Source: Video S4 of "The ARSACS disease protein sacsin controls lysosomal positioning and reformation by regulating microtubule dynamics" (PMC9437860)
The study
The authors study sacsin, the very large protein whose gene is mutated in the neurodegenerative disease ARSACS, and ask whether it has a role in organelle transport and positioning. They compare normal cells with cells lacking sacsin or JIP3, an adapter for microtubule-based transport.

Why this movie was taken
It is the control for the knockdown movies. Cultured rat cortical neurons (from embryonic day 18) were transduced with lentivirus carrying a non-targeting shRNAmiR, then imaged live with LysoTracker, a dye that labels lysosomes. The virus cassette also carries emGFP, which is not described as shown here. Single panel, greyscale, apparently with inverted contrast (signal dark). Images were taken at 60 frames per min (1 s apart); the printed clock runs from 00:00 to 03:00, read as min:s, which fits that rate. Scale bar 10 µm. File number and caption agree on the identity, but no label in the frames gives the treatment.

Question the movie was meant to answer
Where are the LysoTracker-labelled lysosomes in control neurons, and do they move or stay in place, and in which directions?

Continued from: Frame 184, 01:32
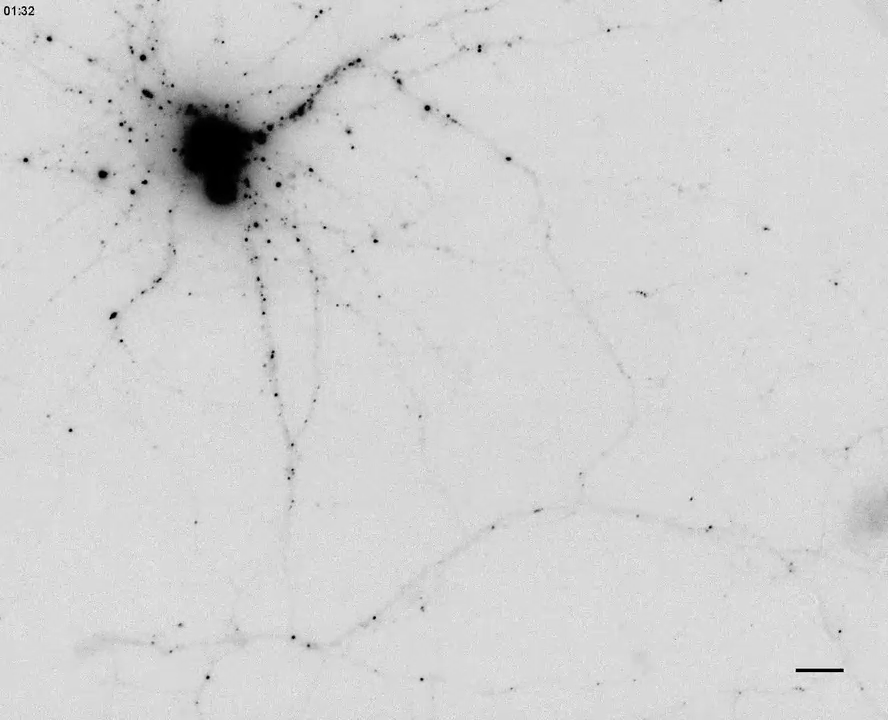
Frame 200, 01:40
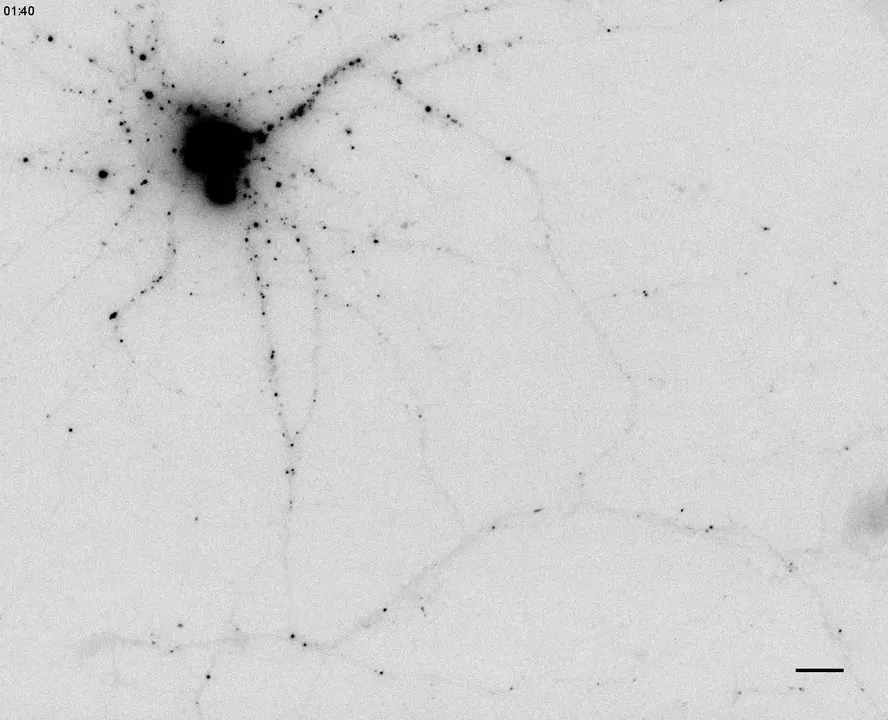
The linked lysosomes stop travelling and abruptly become compact. Their row stays elongated and shifts less than about 0.5 µm toward the soma until the last couple of seconds, when it becomes a nearly round body with a small organelle at its edge. The members may have fused, or they may have pivoted so that they stack end-on or overlap. The earlier switching between smooth and lumpy outlines makes turning at least as likely, and LysoTracker alone cannot show mixing of contents.

The lysosome leaving along the paired neurites keeps running outward, about 15 µm in 8 s, past one parked organelle after another, while the store around it stays put. The exported lysosome moves the opposite way on its branch, about 3 µm nearer the paired neurites.

Far from the soma, the lysosome in the sustained run slows, covering about 5 µm in 6 s before it stops where its neurite reaches the long process. On the thin neurite beneath that process, another lysosome waits, edges forward, then runs about 6–7 µm within the last two to three seconds toward where the two meet. This is a route used by motor traffic earlier, although its polarity remains unknown. A lysosome on the long process itself shifts nearly 3 µm the other way.

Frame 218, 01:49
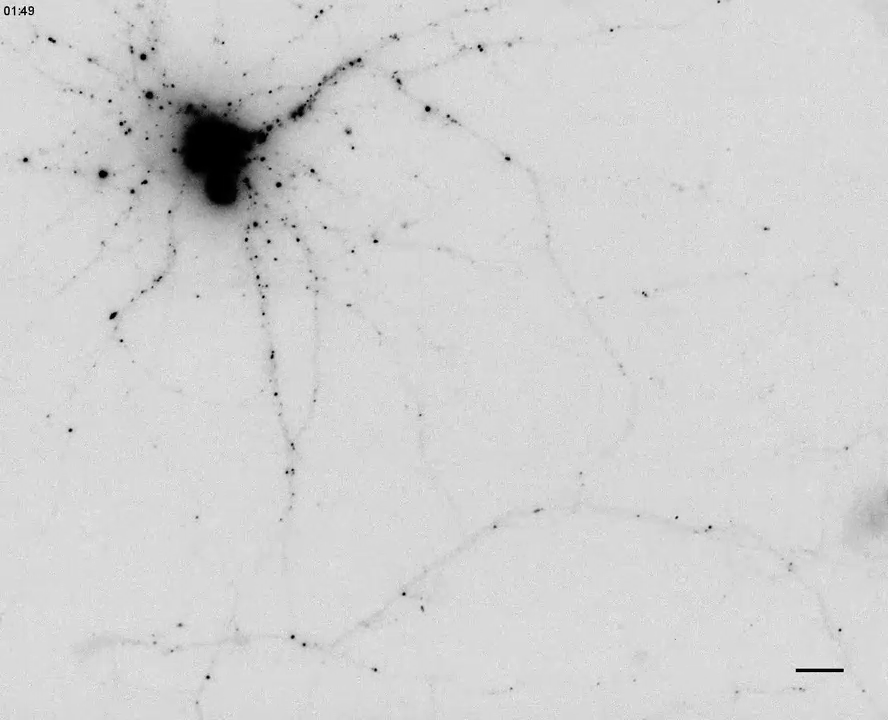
The exported lysosome completes a round trip. It runs the last few micrometres of its branch and enters the paired neurite at about 01:42, some 85 s after it left the row of parked organelles and after reaching nearly 30 µm beyond it. Its contents therefore return to the proximal store rather than stay at the distal end, probably because inward motors gradually won on this cargo.

Another lysosome is going the opposite way. The one that left the base of the paired neurites passes the point where they join, goes by the stationary group just beyond it and continues distally, covering about 18 µm in 9 s, about 2 µm/s. Kinesin is the likely motor if this is an axon.

On the long distal process, a lysosome moves steadily about 5 µm at roughly 0.6 µm/s, then parks. The one that had just run along the neurite beneath advances only about 1.5 µm more, then stops short of the junction. On the faint branch, a further lysosome comes about 6 µm nearer the soma and stops against a stationary neighbour.

The cluster that had become compact stays put and nearly round, so the rounding was not momentary. That fits fusion or stable stacking better than a passing turn, though LysoTracker cannot separate these.

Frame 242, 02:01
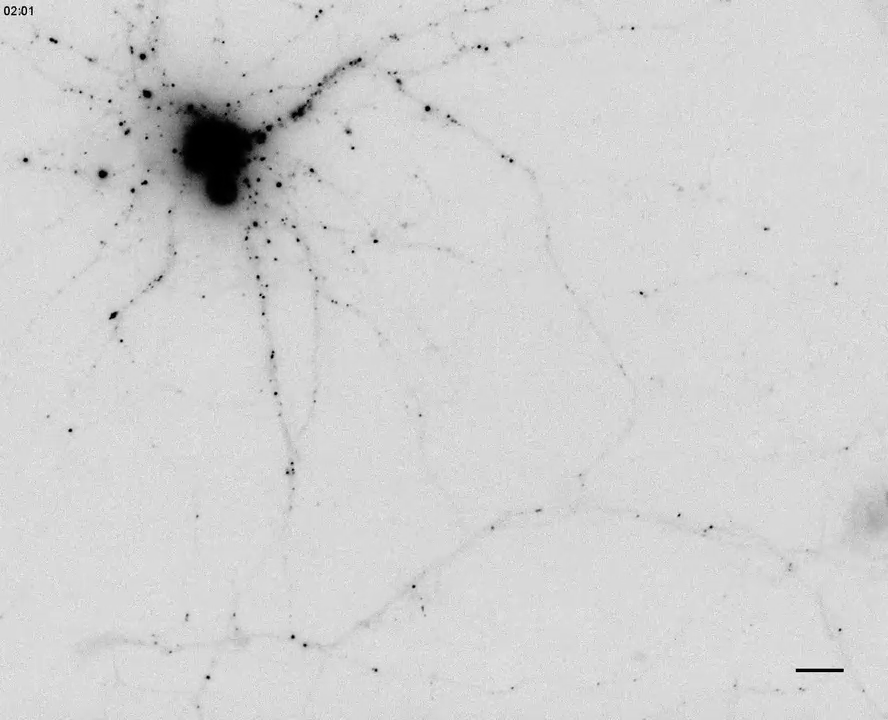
One lysosome keeps running outward and makes the longest trip so far. The organelle that left the base of the paired neurites is now on a thin branch beyond their junction and covers another 22 µm or so in 12 s, slowing as it nears the long process. Since 01:12 it has gone more than 80 µm with only one long stop, so motors can carry single cargoes far out of a mostly anchored store. Where the paired neurites meet, another lysosome shifts about 4 µm distally in the last few seconds and stops beside the stationary group.

Inward traffic runs too: a fainter lysosome on a side branch enters the arching process and turns toward the soma, about 8 µm in all. On that process, the single punctum resolves into two again, about 1.5–2 µm apart. The smaller one now lies on the soma side of its neighbour, so it has probably passed it; that favours overlap over fusion.

Beyond the thick process, a lysosome that had been parked creeps 4–5 µm outward over about 9 s. The rounded cluster near the soma lengthens and shifts about 0.5 µm outward toward its small companion, so my preference for fusion or stable stacking now looks too strong; loose, turning attachment fits as well.

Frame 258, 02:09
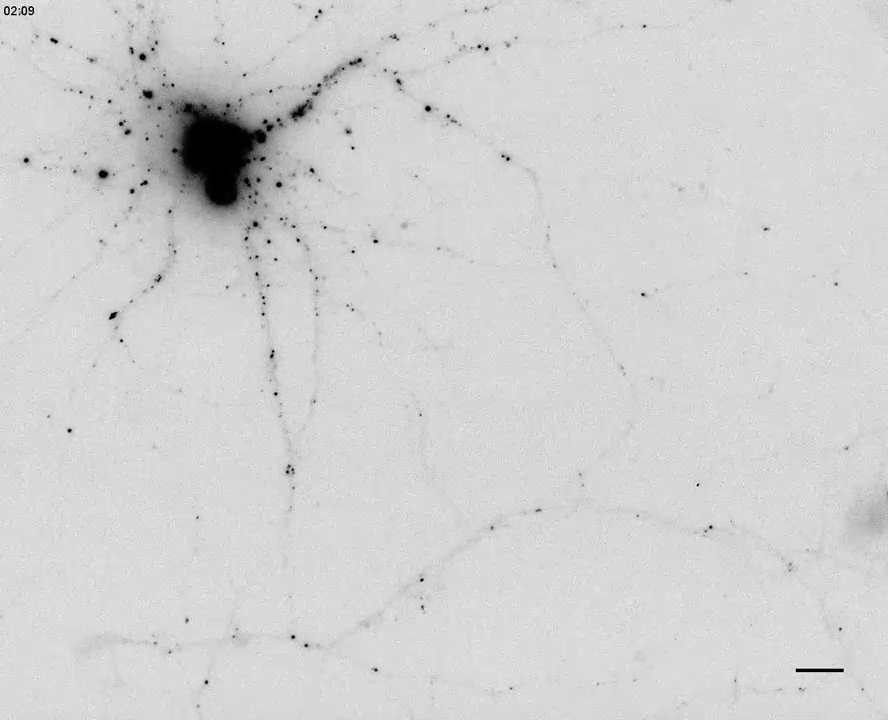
Motors release parked lysosomes into new runs, and a stopping place proves to be only a pause. Where its neurite crosses the long process, the lysosome that ran in earlier jiggles for about 3 s, then travels 7–8 µm back the way it came. One cargo thus uses the same track in both directions, which suggests that it carries or recruits both motor types; the neurite cannot be assigned a polarity.

The long-distance outward lysosome reaches the long process after another 4–5 µm and stops there, so the crossing may be a place where its track ends or its motors stall. Beside the paired neurites, another sits still for about 2 s, then shifts 5–6 µm sideways toward them, hesitating midway, probably along a crossing neurite. Beyond the thick process, the lysosome that had begun to move outward edges another 2–3 µm distally.

On the arching process, the lysosome that turned in from the side branch comes about 5 µm nearer the soma. The two farther in draw together again to within about 1 µm but remain separate. The cluster near the soma barely moves but looks lumpier, consistent with loose attachment. The paired-neurite store largely holds position.

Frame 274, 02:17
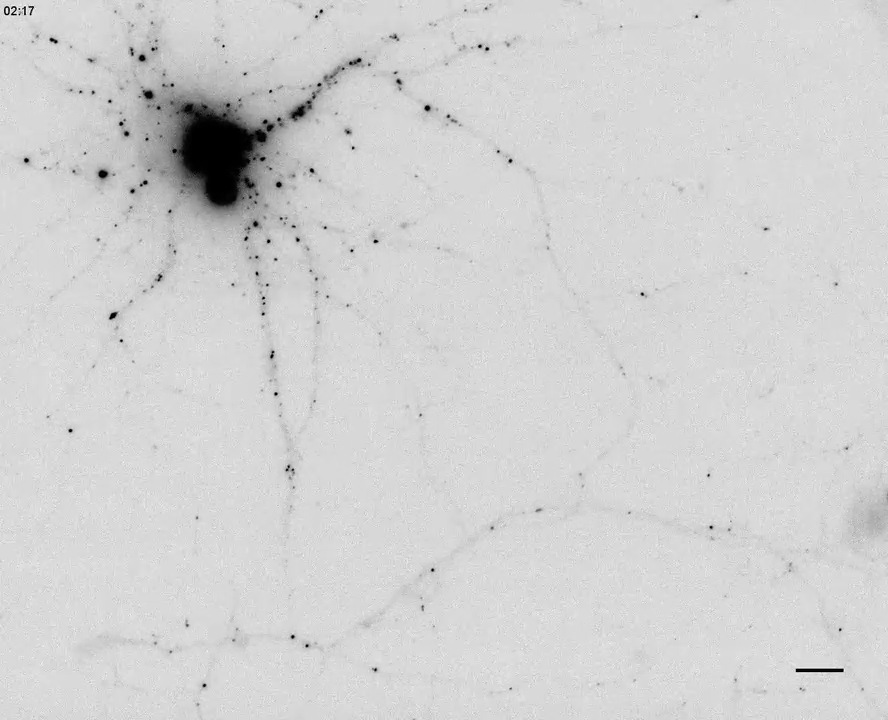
Kinesin-type outward transport is probably at work on the neurite beyond the thick process, where the lysosome that had been edging distally goes about 11 µm farther from the soma in 8 s, mostly above 1 µm/s after a slow first second or so. Its earlier stop was therefore another pause; since it left its long-held place it has covered about 18 µm. If the neurite is a dendrite, dynein on an oppositely oriented microtubule could also be the driver.

Traffic runs inward at the same time. On the faint branch used by the exported lysosome, one waits until about 02:13, then comes about 6 µm toward the paired neurites, passing a stationary neighbour. On the arching process, the lysosome from the side branch gains another 4 µm toward the soma.

Far from the soma, the lysosome that had been leaving the long process continues about 3 µm, then parks. On that process, another shifts about 3 µm in small steps. The two lysosomes farther in on the arching process separate to about 3 µm, strengthening the case for overlap over fusion. The cluster near the soma looks rounder but stays in place; repeated shape changes fit turning or loose attachment.

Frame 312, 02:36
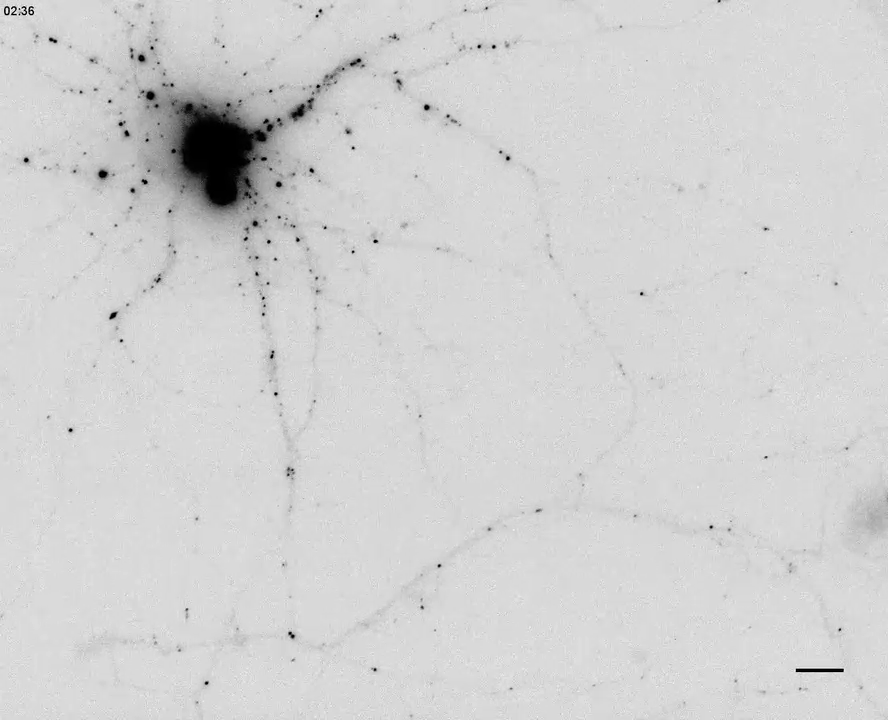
Motors restart lysosomes that looked parked, so several apparent destinations prove to be pauses. The organelle that had been leaving the long process barely moves for about 4 s, then travels roughly 12 µm farther from it in two bursts separated by a rest. The long-distance outward lysosome, stalled where its branch meets the long process, sets off again after about 02:21 and covers roughly 13 µm along a thin path beside that process. Resuming after a stop of about 12 s shows that a long stall need not end a journey.

Beyond where the paired neurites meet, another lysosome leaves the stationary group and moves about 10 µm distally in the last 11 s. On the long process, the two lysosomes that had stayed about 3 µm apart come together again in the last few seconds, fitting local shuttling between favoured stopping sites.

The two lysosomes on the arching process narrow their gap from about 3 to 2 µm but stay distinct, so they are separate organelles that share a stretch of track. The cluster near the soma rounds up while shifting less than 0.5 µm. Most of the paired-neurite store remains anchored.

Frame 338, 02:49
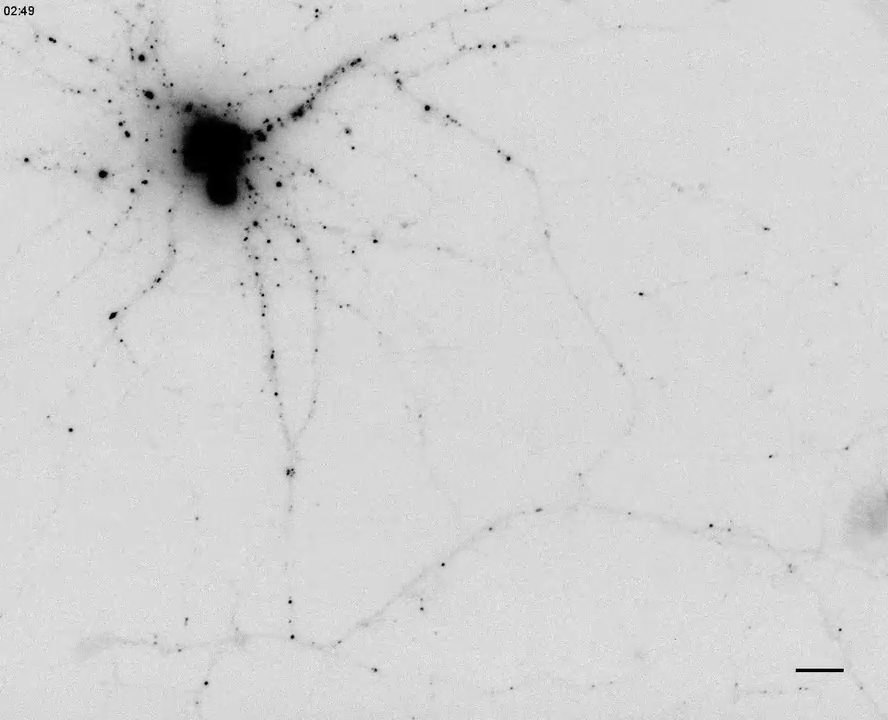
Motors carry lysosomes both ways along one neurite at the same time. On the stretch beyond where the paired neurites meet, a dark lysosome leaves its stationary partner beside the long process and moves steadily about 7 µm toward the soma, at roughly 0.5 µm/s. A fainter one travels about 12 µm distally in bursts, the fastest around 2 µm/s as the two pass each other, then stops near the partner. Their different intensities favour passing over a collision and rebound, so they probably use separate microtubules. Dynein and kinesin could drive the two directions in an axon; mixed polarity makes this unclear in a dendrite. The partners are the pair that met and parted on the long process, so their meeting point is also a junction between neurites.

On the faint branch that the exported lysosome used, another lysosome leaves the paired neurite, goes about 10 µm outward in 8 s, passes a stationary neighbour, waits about 2 s and comes back about 5 µm. A quick reversal on one track fits a switch between opposed motors. The cluster near the soma lengthens again and abuts its small companion, supporting loose attachment. The paired-neurite store mostly stays anchored.

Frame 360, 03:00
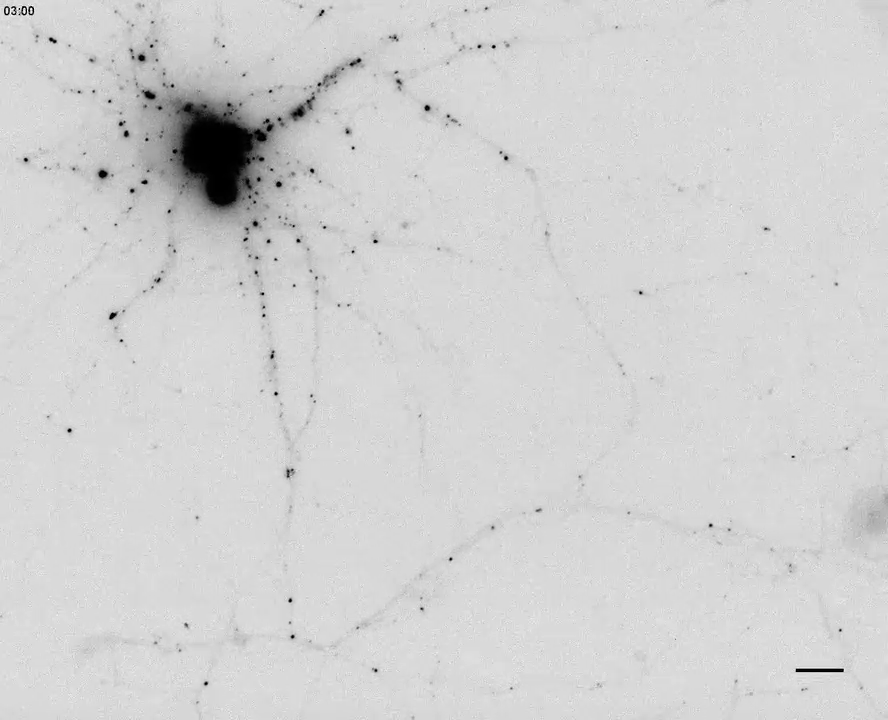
Transport continues to the end, still as separate runs by a few lysosomes. On one of the paired neurites, a lysosome moves about 10 µm away from the soma in 11 s, averaging about 0.9 µm/s, and stops beside a stationary one, so even this mostly anchored stretch carries outward traffic. Kinesin is the likely motor if it is an axon. Along the long process, a lysosome, probably the one that came out through the paired neurites, edges about 5 µm farther in small steps.

Far from the soma, another sits still for about 7 s, then travels 4–5 µm farther away in roughly 4 s, a little over 1 µm/s, which fits motor hauling after a delayed start. The dark lysosome that had just travelled toward the soma beyond the paired neurites stays within about 1 µm, so inward transport did not lead directly to somatic delivery. The cluster near the soma stays elongated beside its small companion, which suits loose attachment.

The soma, thick process and paired neurites end the movie with their stores largely in place. In this single control cell, most lysosomes stay stationary while a minority travel intermittently both ways, without obvious net redistribution over three minutes.

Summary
This neuron keeps most of its acidic, LysoTracker-labelled organelles in or near the soma and thick proximal process, with separate lysosomes spaced along thinner neurites. Most stay anchored, or held by balanced motors: outside the soma, nearly four in five of the clearer starting positions still hold a lysosome at the end. A minority make runs of several micrometres at about 1–2 µm/s, sometimes faster. These speeds and directed paths fit microtubule motors. In neurons generally, these are kinesins and dynein, linked to cargo by adapters such as JIP3, which in zebrafish axons is needed for frequent retrograde lysosome transport (PMC3585007). The movie labels neither motors nor microtubules.

From about 00:17 to 00:35, one lysosome was exported nearly 30 µm, then came back in steps and entered the paired neurite at about 01:42. From 01:12 another left the base of the paired neurites and ran outward more than 80 µm by about 02:08, past many parked organelles, stalled at the long process, then moved on. Near the soma, a probable cluster crept outward until about 00:56, was pulled inward until about 01:32, then stayed nearly still while changing shape. Farther out, lysosomes repeatedly paused, restarted or reversed. Traffic continued to 03:00, with the overall distribution little changed. This arrangement probably maintains local degradative capacity while still allowing individual organelles to be redeployed.

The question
The movie answers this partly. Location is clear: lysosomes concentrate in the soma and thick process, line the proximal neurites and are sparse distally (00:00, 03:00). Most stay in place, as shown by paired-neurite puncta at 00:00, 01:27 and 03:00, while a minority move. Relative to the soma, movement goes both ways: outward at 00:24–00:35, 01:19–02:09 and 02:17, inward at 00:46 and 01:19–01:49 and along the arching process, with both together on one neurite at 02:49. Some distal neurites cannot be traced to this soma, and axons are not distinguished from dendrites, so anterograde and retrograde fractions cannot be assigned. The saturated soma hides its internal traffic. One control cell cannot show an effect of sacsin or JIP3.

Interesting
1. Lysosomes near the soma may travel as a linked group. The probable cluster moved outward by 00:35, inward by 01:27, and looked compact at 01:49 and 02:36 but elongated at 03:00. Tethering seems moderately likely; following its members is uncertain, and fusion is not excluded. Two-colour dextran loading with super-resolution imaging would separate content mixing from contact.

2. Starting a run may limit transport more than speed does, and parked organelles do not block the track. Several lysosomes waited seconds, then ran (01:27, 02:36, 03:00), passing stationary neighbours (01:32, 01:49). I am fairly sure of the pauses, not their cause. Tracking many cells with labelled microtubules and ER, then disrupting tethers or recruiting motors, would test this.

3. Single cargoes reverse on one track (00:46, 02:09, 02:49), and others pass in opposite directions (02:49). I am fairly confident of the reversals, less so of the motors. Polarity markers, compartment labels and acute dynein or kinesin inhibition would identify them.

